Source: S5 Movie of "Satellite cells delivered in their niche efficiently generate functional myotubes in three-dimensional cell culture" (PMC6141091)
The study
The authors embed mouse and human muscle-forming cells in three 3D gels (collagen I, Fibrin, PEG-Fibrinogen) and compare how the cells grow and differentiate. One cell source is satellite cells, the muscle stem cells, left in place on freshly isolated muscle fibres.

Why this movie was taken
It is the PEG-Fibrinogen member of a set filming the fibre cultures in each gel. About 100 Soleus fibres from adult mice (C57BL10 or the 3F-nlacZ-E reporter line; which one is not stated for this movie) were embedded per 100 µl gel, kept 10 days in proliferation medium, then 3 days in differentiation medium. This gel was set by UV light in a 96-well plate, not between silicone posts, so no directed tension is applied. A title card ("PEG FN" is PEG-Fibrinogen) precedes a single view that appears to be unlabelled transmitted light; no fluorescent marker is described and the purple tint is not a reporter. The printed days give culture stage, not a running clock. Arrowheads, where shown, were added by the authors. Frame interval and scale are not given.

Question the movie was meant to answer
What cells are present in this gel at this stage, how are they arranged, and does anything move?

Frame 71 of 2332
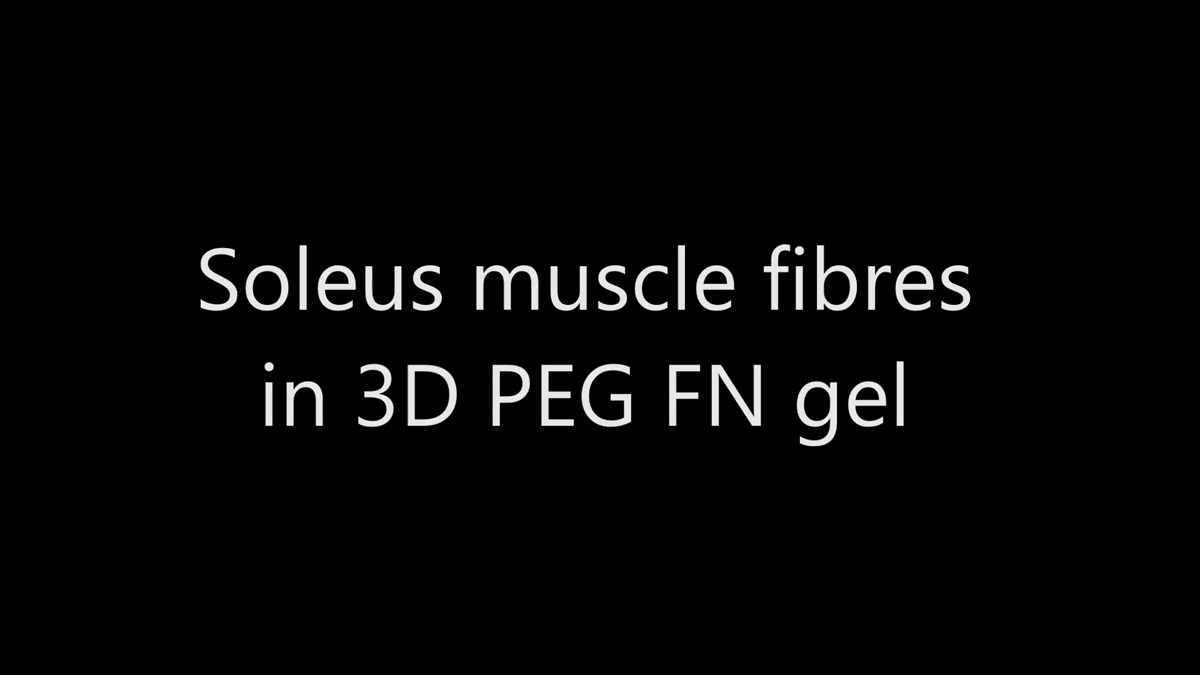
Satellite cells, the stem cells of skeletal muscle, enter this culture still lodged between the membrane of a Soleus fibre and its basal lamina. The Soleus is a largely slow, oxidative muscle whose fibres usually carry relatively many of them. In other work, isolating a fibre activates these cells: they switch on MyoD, leave the fibre and divide as myoblasts. When growth factors are withdrawn they exit the cell cycle, express myogenin and fuse into multinucleated myotubes, which may twitch once their sarcomeres and calcium handling mature.

PEG-Fibrinogen surrounds the fibres with a crosslinked mesh in which fibrinogen offers integrin-binding and protease-cleavable sites, so cells probably have to cut or squeeze their way through it. With no posts to anchor tension, any alignment would have to come from the original fibres, cell-cell contact or local pulling on the gel. The test is whether ten days of proliferation and three of differentiation yield migrating mononucleated cells, myotubes or both, and whether anything contracts.

The current frame is only the title card naming Soleus fibres and the gel, so it shows no cells; survival, outgrowth, fusion and movement all remain open.

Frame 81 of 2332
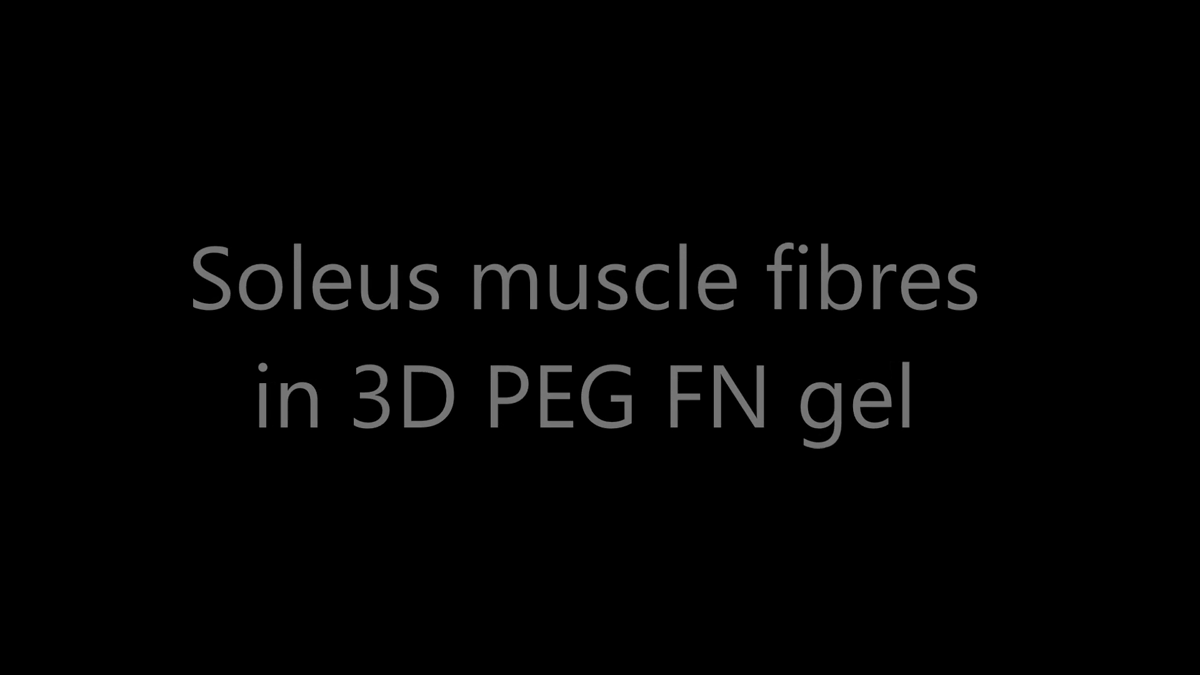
The fibres and their satellite cells have still not come into view: the title card is only fading out, so this interval says nothing about survival, outgrowth, fusion or contraction in PEG-Fibrinogen.

When the culture appears, cell form will be the first clue to its state. Mononucleated spindle or branched cells lying free in the gel would suggest that satellite cell progeny left their fibres and made their way through the mesh, although without a marker fibroblast-like cells carried over with the fibres could look similar. Long, smooth, thicker cells would suggest myotubes formed by fusion, but a surviving original fibre could also be long, so striations, width and blunt or tapered ends will matter. Repeated shortening of one such cell, pulling its neighbours with it, would be the strongest sign of working sarcomeres.

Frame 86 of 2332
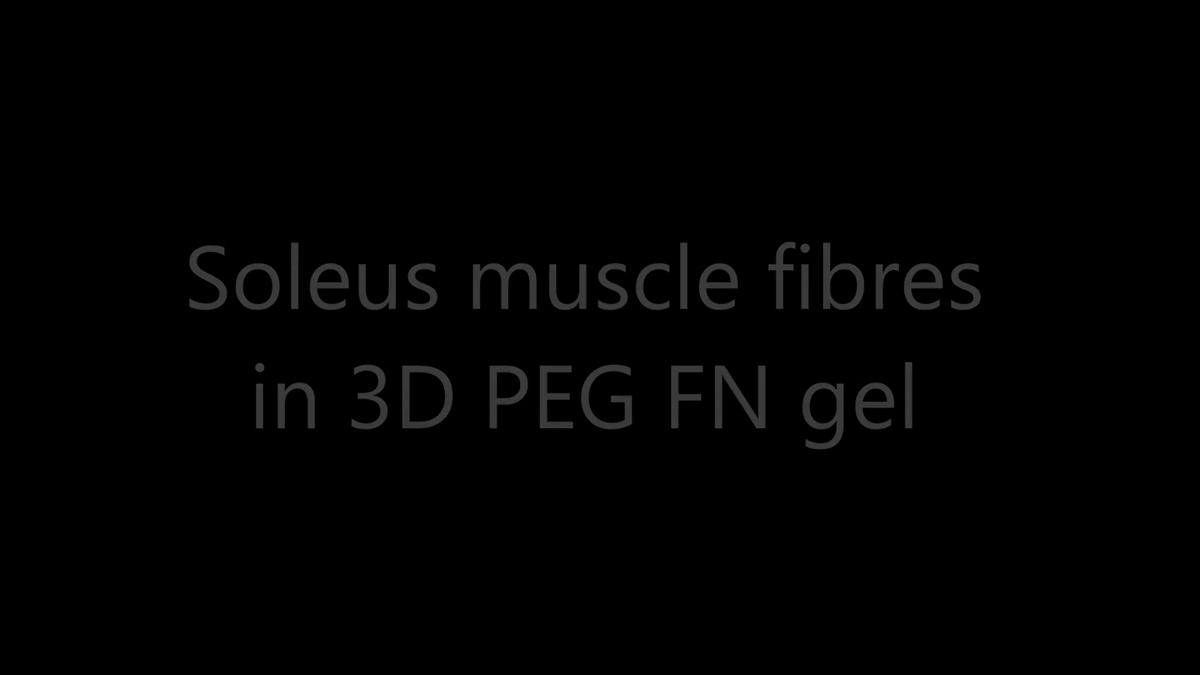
The fibres and the cells derived from them are still out of view, because only the title card continues to fade; survival, outgrowth, fusion and contraction in PEG-Fibrinogen remain untested.

One point will matter for reading movement once the culture appears. Cells crawling through a crosslinked gel usually advance over minutes to hours, since they must form new integrin adhesions and often cut the matrix ahead of them, whereas a twitch driven by calcium release and myosin is over in a fraction of a second to a few seconds. With no frame interval given, speed alone cannot separate the two here. Reversibility can: a contracting myotube or surviving fibre should shorten and return to its starting length, probably tugging the nearby gel and cells with it, while a migrating cell should end up somewhere new.

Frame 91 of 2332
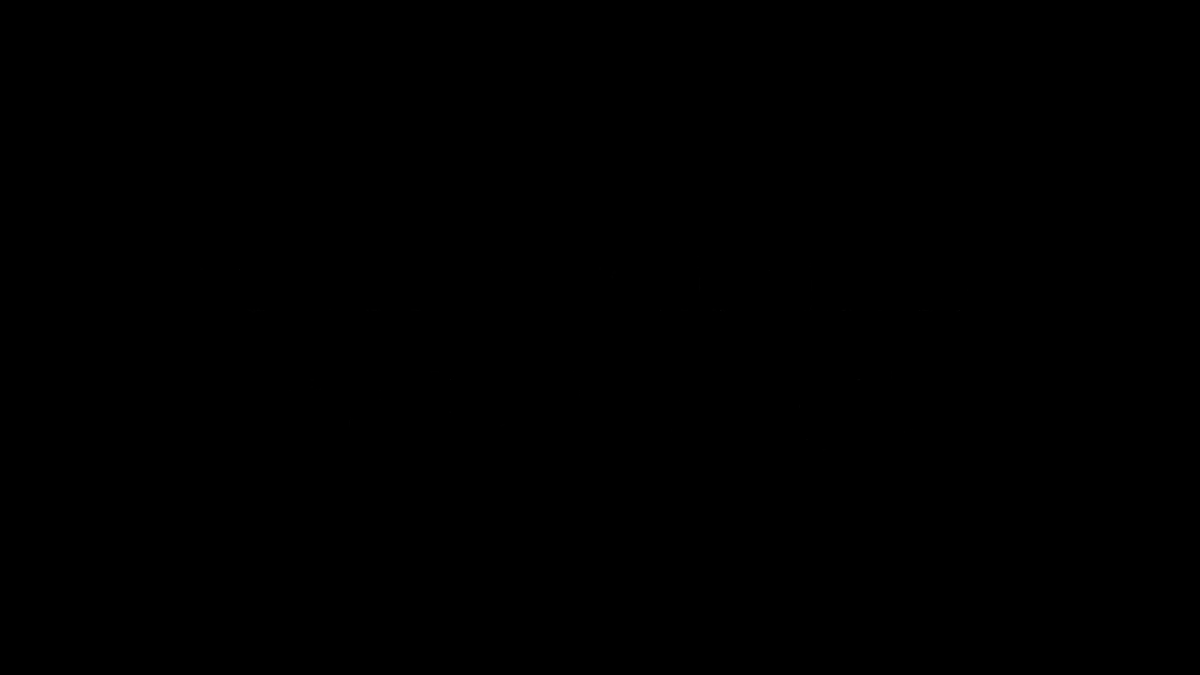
The fibres and their satellite cell progeny are still unseen: the title has gone and the frame is black, a gap between card and culture, so nothing can be said yet about survival, outgrowth, fusion or contraction.

One caution applies once cells appear. Stillness would not rule out differentiation, because in other muscle cultures myoblasts fuse into myotubes before their sarcomeres, calcium release and membrane excitability are mature enough to produce spontaneous twitching, and three days in differentiation medium may catch them in between. The original fibres may also have changed over about thirteen days. Isolated fibres that are damaged often hypercontract into short, dense, irregular remnants as calcium floods in, and such a body would be a dead parent fibre, not a product of the satellite cells.

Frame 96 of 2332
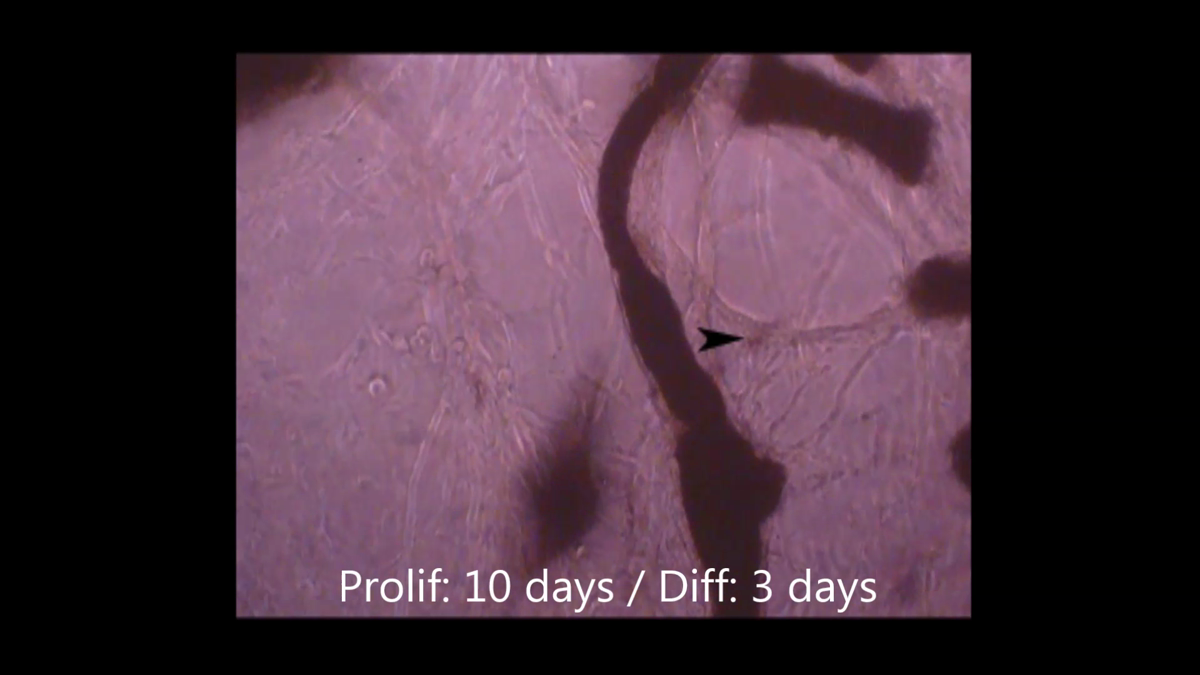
The gel now holds a dense population of long, thin cells, so cells have survived and spread well beyond the fibres by this stage. Many are probably satellite cell progeny, as myoblasts or young myotubes, though nuclei cannot be counted here and fibroblast-like cells could contribute. The thick, opaque bodies are probably the original Soleus fibres: one is long and curved with a swollen stretch, others are blunt stumps, which fits partial hypercontraction and death, although small fibre bundles could look alike.

Slender cells run along the long fibre and gather into strands that reach between dark bodies, curving around a cell-poor pocket. With no posts, the fibres probably act as local guides and anchors, with cell-cell adhesion drawing neighbours into line; elsewhere the cells cross at many angles. The authors' arrowhead marks one such strand, ending at a stump. A few round, refractile cells may be dividing, detached or dying. Nothing clearly shortens or migrates in these first few frames, so contraction remains untested.

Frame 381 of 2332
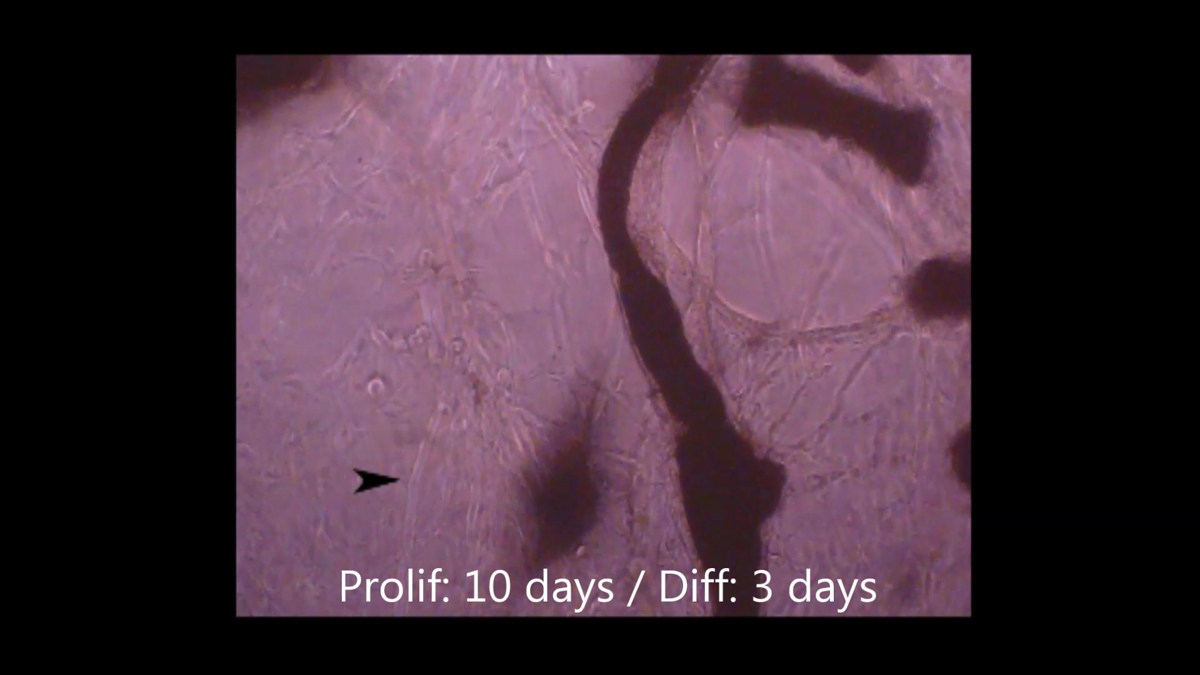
Several groups of cells in this gel are contracting: they jerk briefly, return to where they started and jerk again, which fits twitching myotubes with working sarcomeres rather than crawling cells. The authors' arrowheads follow this. The strand bordering the cell-poor pocket gives irregular tugs away from the pocket, near frames 105, 113 and 149. The thin cells beside the upper part of the long fibre then fire a short burst, at least four twitches between about 177 and 213, and draw the strand the opposite way, into the pocket, as they do so. The third arrowhead settles on a slender cell in the open gel.

The looser cluster is tugged too, its round cells carried along passively by a pixel or two, while much of the field stays still. Shaking of the dish would have moved everything together. The different timing of strand, burst and cluster suggests several independently excitable myotubes or bundles, partly coupled through fibres and gel.

No cell ends anywhere new, so migration is not seen. A fine, granular web fills the inner bend of the long fibre and joins the strand; its smoothly arched edge suggests cells and matrix under shared tension.

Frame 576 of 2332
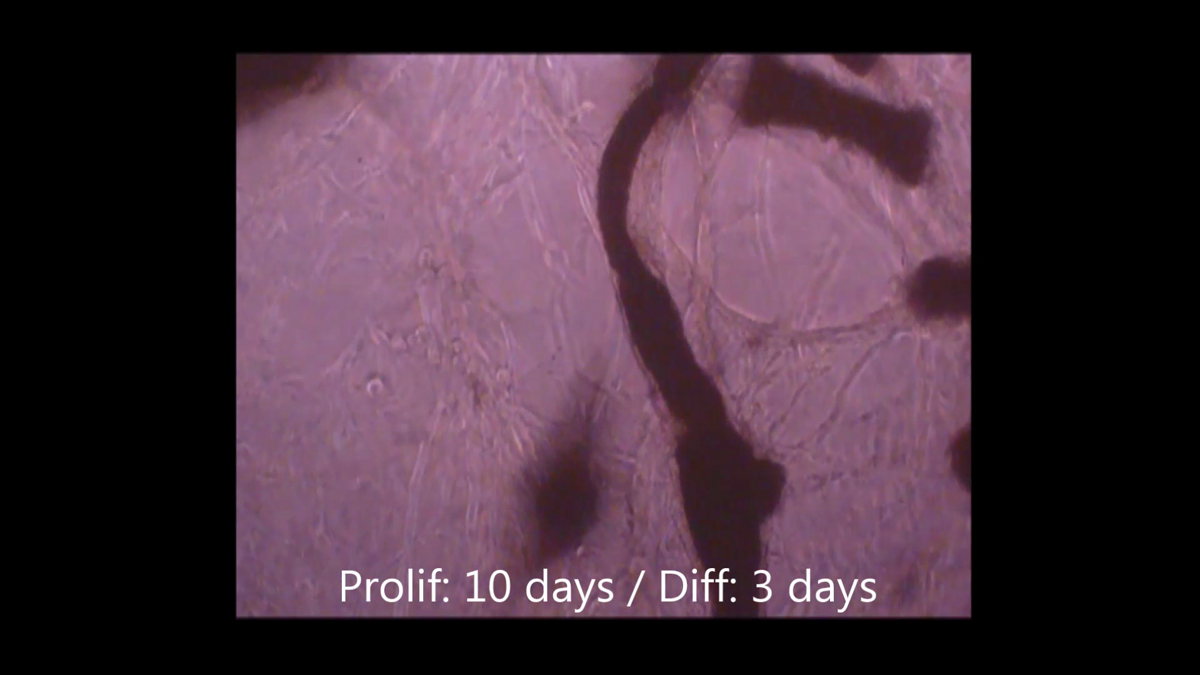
The culture keeps twitching. The strand below the pocket gives single, well separated tugs away from it, near frames 413, 457, 509 and 541, while the looser cluster jerks more often and more strongly from about frame 533, its round cells moving with it and coming back. Two rhythms in one field fit separate myotubes or bundles that set their own pace, as spontaneously active muscle cells can without nerves.

The slender cell marked by the arrowhead shifts only faintly, by a pixel or less, but in time with the upper part of the cluster. It may be a weakly contracting young myotube or a neighbour being pulled; its long, smooth, nearly unbranched form cannot decide, since nuclei are not visible.

Thin cells also fan from one end of the blurred, dark body, probably a fibre remnant or clump out of the focal plane. This arrangement suggests outgrowth from it, or cells pulling toward it as an anchor. The granular web in the long fibre's bend looks softer again while its outline stays put, so focus, not growth, probably explains its earlier crispness. No cell migrates.

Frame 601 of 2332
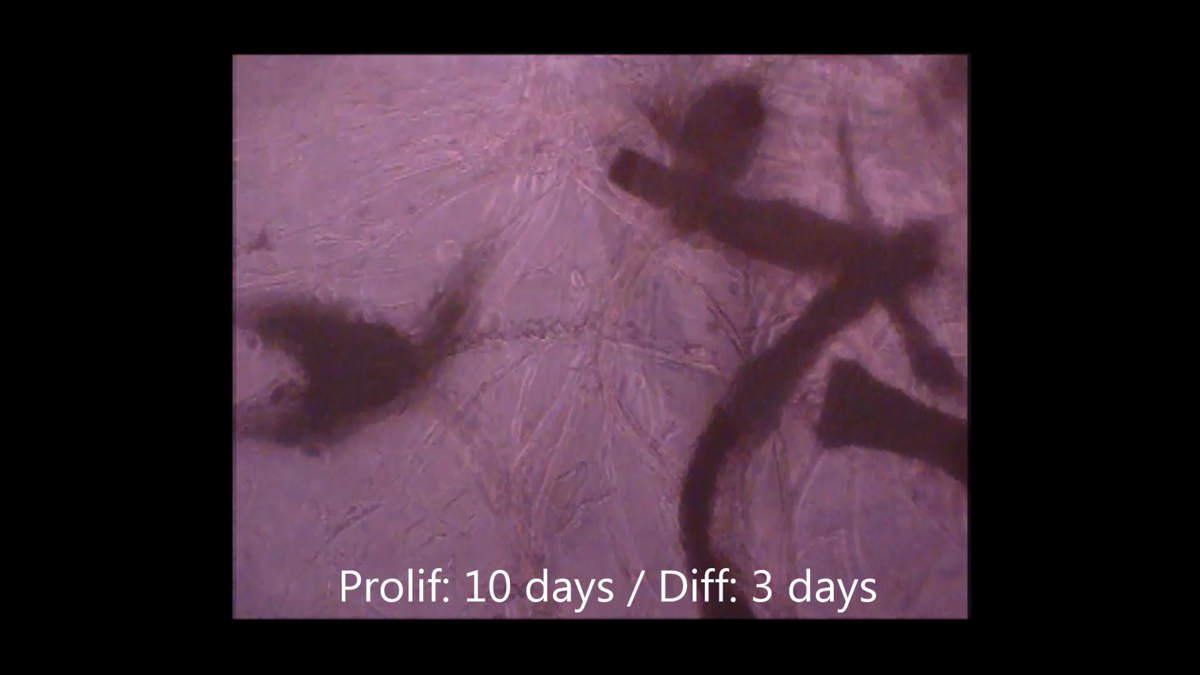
The culture now shows more of the same scaffold rather than a new event: the movie dissolves to a neighbouring, overlapping field, so the apparent displacement of fibres is not contraction or migration. The long fibre's bend, the blunt stump beside it and the edge of the cell-poor pocket are all recognisable again.

Beyond the bend, the long fibre reaches another thick, opaque body, where they either touch or cross at different depths. Long slender cells fan out from around that body's blunt tip and cross the gap toward an irregular dark mass, probably a clump of fibre remnants. This supports the earlier idea that fibres act as anchors and local guides in a gel without posts. The cells may have grown out from these bodies or pulled into line between them.

A beaded strand runs from the clump toward the long fibre; its granules could be small rounded cells, blebs or debris. Some cells in the previous field twitched, so some of these are probably myotubes too, but movement cannot be judged across the dissolve.

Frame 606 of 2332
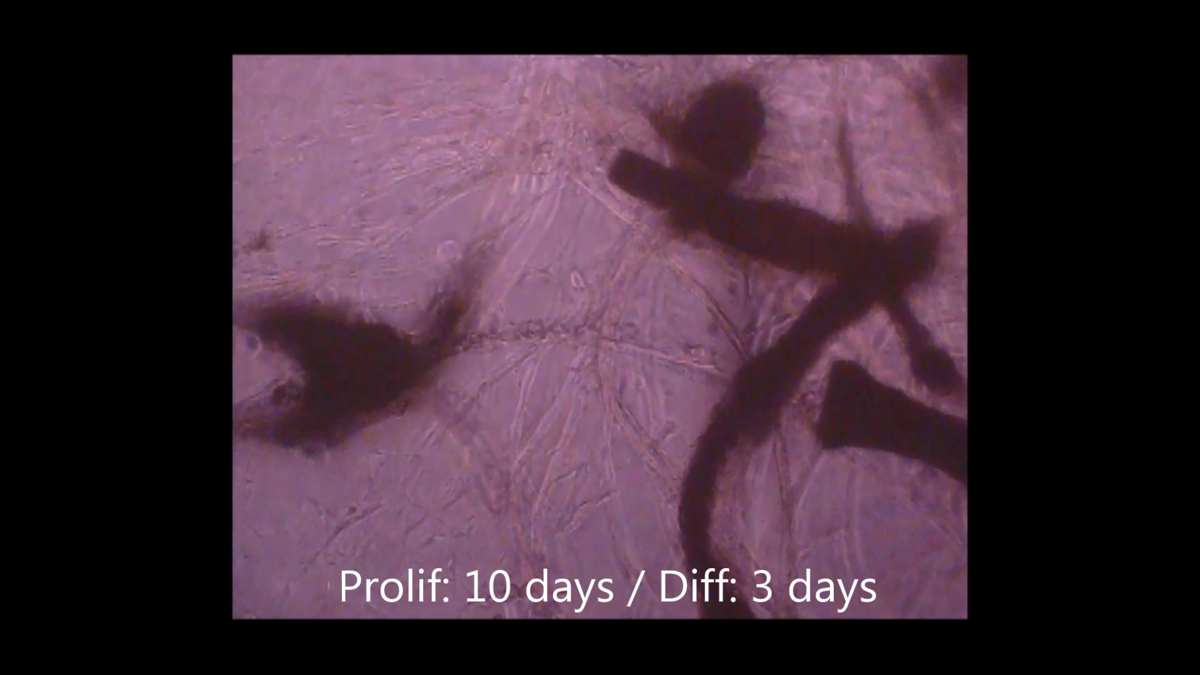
The culture has not changed over this interval: the fibres, the clump and the cells between them keep their positions, and the sharper edges come from the dissolve finishing, not from cells thickening or spreading. Nothing shortens or crawls, though so few frames could easily miss a twitch.

The settled view makes the links between fibres easier to follow. A slender, straight, dark-edged cell or pair of cells spans the angle between the blunt-tipped body and the long fibre, meeting the long fibre beside other thin cells. Its straightness suggests that it is held taut between two anchors, as a young myotube or an elongated myoblast might be, but no nuclei or striations are visible to decide.

The beaded strand leaving the clump continues as a smoother strand almost to the long fibre. Its beads probably lie along a cell-lined path, and could be rounded or dying cells, or fragments of a degenerating one.

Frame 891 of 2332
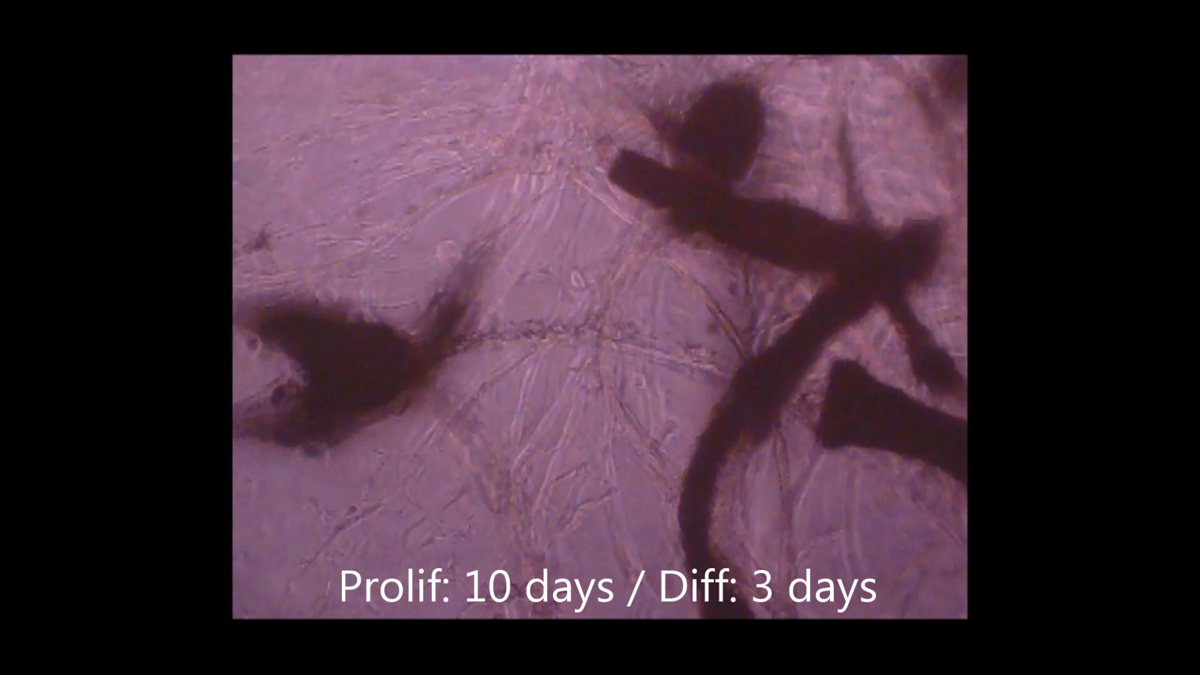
A curved, granular strand of cells, running from beside the blunt-tipped body to the outer side of the long fibre, switches from rest to a burst of contraction. It lies still until about frame 737, then straightens within a single sampled step, by 741. At first it stays partly shortened, with small twitches riding on top; from about 830 it relaxes most of the way between them. This resembles an unfused tetanus, in which fresh calcium release arrives before the last twitch has ended, giving way to more separate twitches. Such fast, reversible shortening is strong evidence that the strand contains myotubes with working sarcomeres.

The strand pulls its surroundings with it. Cells and matrix on either side converge on it, part of the beaded row is drawn sideways, and the dark rounded body behind the blunt-tipped one jerks too. The opaque bodies are probably passive anchors, since they move with the strand and do not shorten.

Cells below the clump make small, regular movements even while the strand rests, so activity is not driven by one common pacemaker. No cell crawls or divides.

